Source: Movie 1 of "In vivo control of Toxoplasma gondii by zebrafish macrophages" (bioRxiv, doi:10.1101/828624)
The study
The authors inject tachyzoites of the parasite Toxoplasma gondii into the hindbrain ventricle of zebrafish larvae 3 days after fertilization, and use live imaging and electron microscopy to test whether the fish can serve as an infection model and how parasites and host cells behave in it.

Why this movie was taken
It is part of the basic description of the infection model. A living, anaesthetised larva, mounted in agarose and kept at 33°C, was injected with type I (RH) Toxoplasma expressing GFP (green marks the parasites; host cells are not labelled). Widefield fluorescence time-lapse with a 40x objective; one z plane is shown out of 60 taken 2 µm apart. Single panel. Frames are 10 min apart. The printed clock is hours:minutes after infection, from 03:50 to 08:00 in the usable frames (the caption says until 8 h 30 min). Scale bar 20 µm.

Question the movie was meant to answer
What happens to individual parasites in the living larva over these hours, in number, shape, size and position?

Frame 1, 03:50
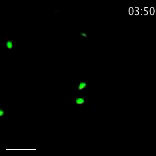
Toxoplasma tachyzoites are crescent-shaped single cells, about 6 by 2 µm, that can grow only inside a host cell. In cultured cells a tachyzoite glides on its actin-myosin motor, enters within a minute or less and seals itself in a parasitophorous vacuole. There it builds two daughters inside the mother (endodyogeny), and type I RH repeats this roughly every 6 to 8 hours. Here the host is a living zebrafish hindbrain kept at 33°C, a compromise between fish physiology and a parasite that grows best at 37°C. The movie tests whether individual parasites divide, stay put, move or are destroyed, for example by macrophages.

At 03:50 the parasites are still mostly solitary. Four bright GFP-positive bodies, one cut off by the field edge, and a dimmer slender one lie scattered in the plane. The complete bright ones are compact ovals about 4 to 5 µm long, the size of single tachyzoites, and two lie about 10 µm apart, too far to share a small vacuole. Their strong GFP suggests intact cytoplasm. The dim one is probably out of focus, though it could be losing its GFP. Because host cells are unlabelled, this frame cannot show whether any parasite is intracellular; by nearly four hours some probably are.

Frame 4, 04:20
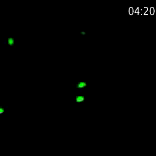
The parasites are staying put rather than travelling, and none has divided: the same four bright bodies and the dim one remain, still about the size of single tachyzoites. In three-dimensional gels, moving tachyzoites average about 0.6 µm per second (PMC3906025), yet here the parasites end only about 0.6 to 2.4 µm from where they were half an hour earlier. All shift toward the same side, so much of this is probably the larva or its tissue drifting, although the unequal distances mean the tissue also deforms a little. Such stillness fits parasites enclosed in vacuoles, where motility is normally quiescent (PMC4223073), but extracellular parasites that are inactive or trapped would look the same.

The upper member of the close pair turns its long axis by roughly 20° within the first 10 minutes and then holds it; the parasite or its host cell may have shifted, or its tilt relative to the focal plane changed. The dim body loses more than half its signal over those same 10 minutes, jumps sideways by about 2.5 µm and largely comes back, while its GFP stays weak. A small movement in depth would explain this at least as well as progressive GFP loss. Any daughter budding would be hidden, because cytoplasmic GFP does not outline daughters inside the mother.

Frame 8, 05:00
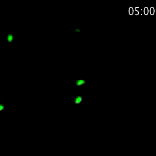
The parasites still have not divided, but they are no longer simply drifting with the tissue. Three bright tachyzoites share a shift of roughly 2 µm, while the lower member of the close pair does not follow and even slips slightly the other way. The gap between the two widens step by step from about 9.5 to 12 µm, and that lower parasite turns by some 40° within 20 minutes and then largely holds its new axis. Its partner rocks one way and back.

A few micrometres in 40 minutes is far too slow for sustained gliding, although brief bouts between frames would be missed. Host cells carrying or reshaping around intracellular parasites probably explain the movement; local tissue deformation, or passive movement of extracellular parasites, could too.

The faint body also slides about 4 µm independently, with fluctuating signal but no disappearance, so rapid destruction is unlikely. Each bright body keeps the size of a single tachyzoite; internal budding remains undetectable.

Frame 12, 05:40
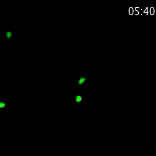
The parasites still show no division, but those in one half of the field are losing signal in this plane. The faint body dims step by step and is almost gone by 05:40, over tens of minutes. The solitary tachyzoite beside it loses about a third of its signal, the upper member of the pair nearly a fifth and the lower member least, while the edge parasite brightens as more of it comes into view. Loss that grades across the field is what a slight tilt of the tissue out of focus would produce. A membrane rupture would probably spill one parasite's cytoplasmic GFP within minutes and spare its neighbours. Slow killing and digestion of the faint one in a phagocyte remains possible.

The lower member of the close pair shortens into a rounder profile without clearly enlarging, so it has probably tipped toward the viewing axis; early rounding before daughters emerge is less supported. Its partner keeps rocking back and forth. Their separation grows only slightly, to about 12 µm, so the earlier separation has largely stalled. The edge parasite is lying flatter, still as one body.

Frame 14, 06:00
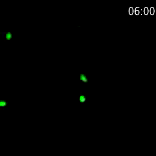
The upper tachyzoite of the close pair is being turned around in its surroundings, still without dividing. Its long axis swings in one direction by roughly 80 to 90° over two 10-minute steps, more than its earlier rocking, and its outline ends up wedge-shaped, wider at one end. Such a profile suits a tilted crescent; two daughters starting to separate would look similar, but no cleft is visible.

Both members of the pair move about 2 to 2.5 µm in different directions, widening their gap to nearly 14 µm, so the separation I called stalled has resumed. The other two bright parasites shift only about 1 µm, in opposite directions, which excludes simple whole-larva drift. Host cells crawling or reshaping around them remain the likeliest cause, though weak parasite motility is possible.

The solitary tachyzoite regains GFP signal, so its earlier dimming was probably a focus change, not killing. The faint body is barely detectable and its fate stays open.

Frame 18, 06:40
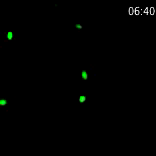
The faint parasite is alive, or at least intact enough to hold its GFP: it returns in one 10-minute step at 06:10, where it had almost vanished, as a slender body about 4 to 5 µm long, and then persists. The solitary tachyzoite in the same half of the field brightens in that step, and a very dim speck beyond them, glimpsed at 03:50, reappears in the same place relative to the faint parasite. GFP synthesis could hardly restore several signals so abruptly, so tissue or parasites probably moved back into focus, which now makes digestion of the faint parasite unlikely. The speck may be a sixth parasite lying mostly outside this plane.

The upper tachyzoite of the pair keeps its slanted wedge shape until about 06:30, then turns back by roughly 25 to 30° and becomes a single smooth oval by 06:40. This favours a tilted crescent over separating daughters. It moves away mainly in the last step, widening the gap to about 16 µm, while the lower one stays nearly in place and rounded. Host-cell movement remains the likeliest driver. No parasite has visibly divided, though budding inside a mother would still be hidden.

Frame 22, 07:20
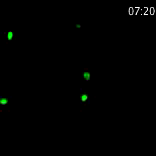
The upper tachyzoite of the pair may now be completing endodyogeny, the first plausible division here. It stays a single oval until about 07:00. By 07:10 it is broader and notched at one end, and by 07:20 it shows two side-by-side lobes with a faint darker line between them. Daughters formed inside the mother normally emerge lengthwise, taking over her membrane, so a longitudinal cleft is what separation should look like. The timing, more than seven hours after infection, also suits a parasite whose division cycle takes about seven hours in culture (PMC12345243). If so, this parasite is probably inside a host cell.

Its GFP also dims by 07:20, however, so a tilted crescent leaving focus, or early damage, could mimic the cleft. Sister tachyzoites normally stay joined at their bases until they leave the host cell (PMC11377541), so they need not move apart; a cleft that keeps its direction while the GFP holds steady would be the better sign of division.

The pair's gap shrinks from about 16 to 15 µm, so their separation was not one-way. The lower, solitary and edge parasites remain single. The faint one nearly vanishes at 06:50 and returns by 07:00, supporting focus changes over digestion.

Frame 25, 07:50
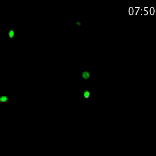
The upper parasite of the pair keeps its two halves, which strengthens the case for endodyogeny. The dark seam does not close: it stays along nearly the same line at 07:30, 07:40 and 07:50 and deepens, and the two brighter strips end up about 2 µm apart, close to the width of one tachyzoite. The body has meanwhile widened from under 3 to about 4 µm with little change in length, giving a round profile split down the middle, as expected of two daughters packed side by side in one vacuole. They need not separate further, because sisters normally remain joined while intracellular.

Its peak brightness keeps falling, but its total GFP, which dropped by about a fifth at 07:20, has since changed little. Most of the recent dimming is therefore probably the same GFP spread over a wider body, rather than a continuing leak. A swollen, injured parasite or a blurred one could still look round and hollow, though a hollow should darken the centre from every direction rather than along one line. Field-wide bleaching or focus loss is unlikely, because its bright neighbours stay bright.

The lower parasite remains a single bright body and moves toward it, mostly in the last 10 minutes, narrowing the gap to about 13 µm, probably carried by its host cell or tissue. The solitary and edge parasites only drift slightly and stay undivided; the faint one persists.

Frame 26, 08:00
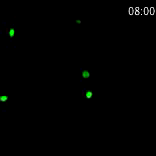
The upper parasite of the pair holds its two-part, rounded form instead of deteriorating. It is about 4 µm across, its brightness recovers slightly, and the midline seam persists along nearly the same line, now for 40 minutes since 07:20. A leaking or dying parasite should keep fading, and this one does not, so two daughters packed in one vacuole is now the likeliest reading. A stably tilted, defocused or swollen single parasite is not excluded, because the seam is shallow and no daughter membrane is labelled. That the halves stay together does not count against division, since sister tachyzoites normally stay joined inside the host cell.

The lower parasite slides about 1.5 µm sideways while the others shift only about 0.4 to 1.2 µm in a roughly shared direction, probably tissue drift. The pair's gap reopens to nearly 14 µm, so the approach seen at 07:50 was brief. Local host-cell movement remains the likeliest cause.

At eight hours the same five GFP-positive bodies remain: none has clearly been destroyed, and one probably holds two daughters. This suggests survival with slow or unsynchronised replication, though one focal plane cannot establish that.

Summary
Toxoplasma tachyzoites must enter a host cell to replicate; from other work, each mother then builds two daughters inside herself and is consumed as they emerge, and sisters stay joined at their bases until they leave the host cell (PMC11377541). This movie shows five GFP-positive bodies persisting in the hindbrain from 03:50 to 08:00. Most keep the size of single tachyzoites. All end about 7 to 10 µm from where they began, largely through shared drift, far slower than sustained gliding. Two neighbours also move independently: their gap grows from about 10 µm to 16 µm by 06:40–07:00, then falls to about 14 µm by 08:00. The upper one turns sharply around 05:40–06:00. Unlabelled host cells probably carry or reshape around them. The faint parasite vanishes by 05:50 but returns at 06:10 together with its neighbours' signal, so focus explains its dimming better than digestion. From 07:10 the upper parasite broadens; from 07:20 to 08:00 it shows two halves with a persistent seam, probably two daughters in one vacuole.

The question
The movie answers partly. Number: five bodies at 03:50 and five at 08:00, with no clear destruction; a sixth, very dim speck comes in and out of view. One of the five probably becomes a pair of daughters that stay together. Shape and size: most stay single ovals, and apparent rotation or tilting explains many changes. The exception is the upper parasite of the pair, which widens from under 3 to about 4 µm at similar length (compare 07:00, 07:20 and 07:50). A seam that keeps its direction, strips about 2 µm apart and fairly steady total GFP after 07:20 favour endodyogeny, but swelling or defocus remains possible. Position: shared slow drift, plus independent displacement of the pair (03:50, 06:00, 08:00). The single plane and unlabelled host cells leave division, damage and intracellular residence unproven.

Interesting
First, the upper parasite widens and dims as its seam appears. This could be two daughters in one vacuole or an injured, swelling parasite. In the study's macrophage movie, an isolated dim, round parasite is already present before 2 hours, too early for a completed division, and fades away over about 1.5 hours, so rounding and dimming alone do not show division. Here the signal levels off and the seam stays. My confidence in division is moderate. Reviewing the full z-stack, adding an inner-membrane-complex marker such as IMC1 to outline daughters, and imaging longer would distinguish these.

Second, relative to the mean drift of the other parasites, the lower member of the pair moves about 7 µm over four hours. It may ride in a host cell that shifts slowly. A macrophage in the study's macrophage movie moves about 20 µm in half an hour before lingering beside parasites, so a roaming macrophage would probably carry it farther, though a lingering one would not. I am confident about the relative motion, but not its cause. Labelled macrophages and membranes, with a motility-deficient parasite for comparison, would test this.

Third, only one parasite shows a probable division by eight hours, so replication may be unsynchronised, through different invasion times, host cell types or slower growth at 33°C. My confidence is low with five parasites, and a seam could be hidden in the brightest, overexposed ones. Counting parasites per vacuole across many larvae, and in cultured cells at 33°C and 37°C, would help separate these causes.

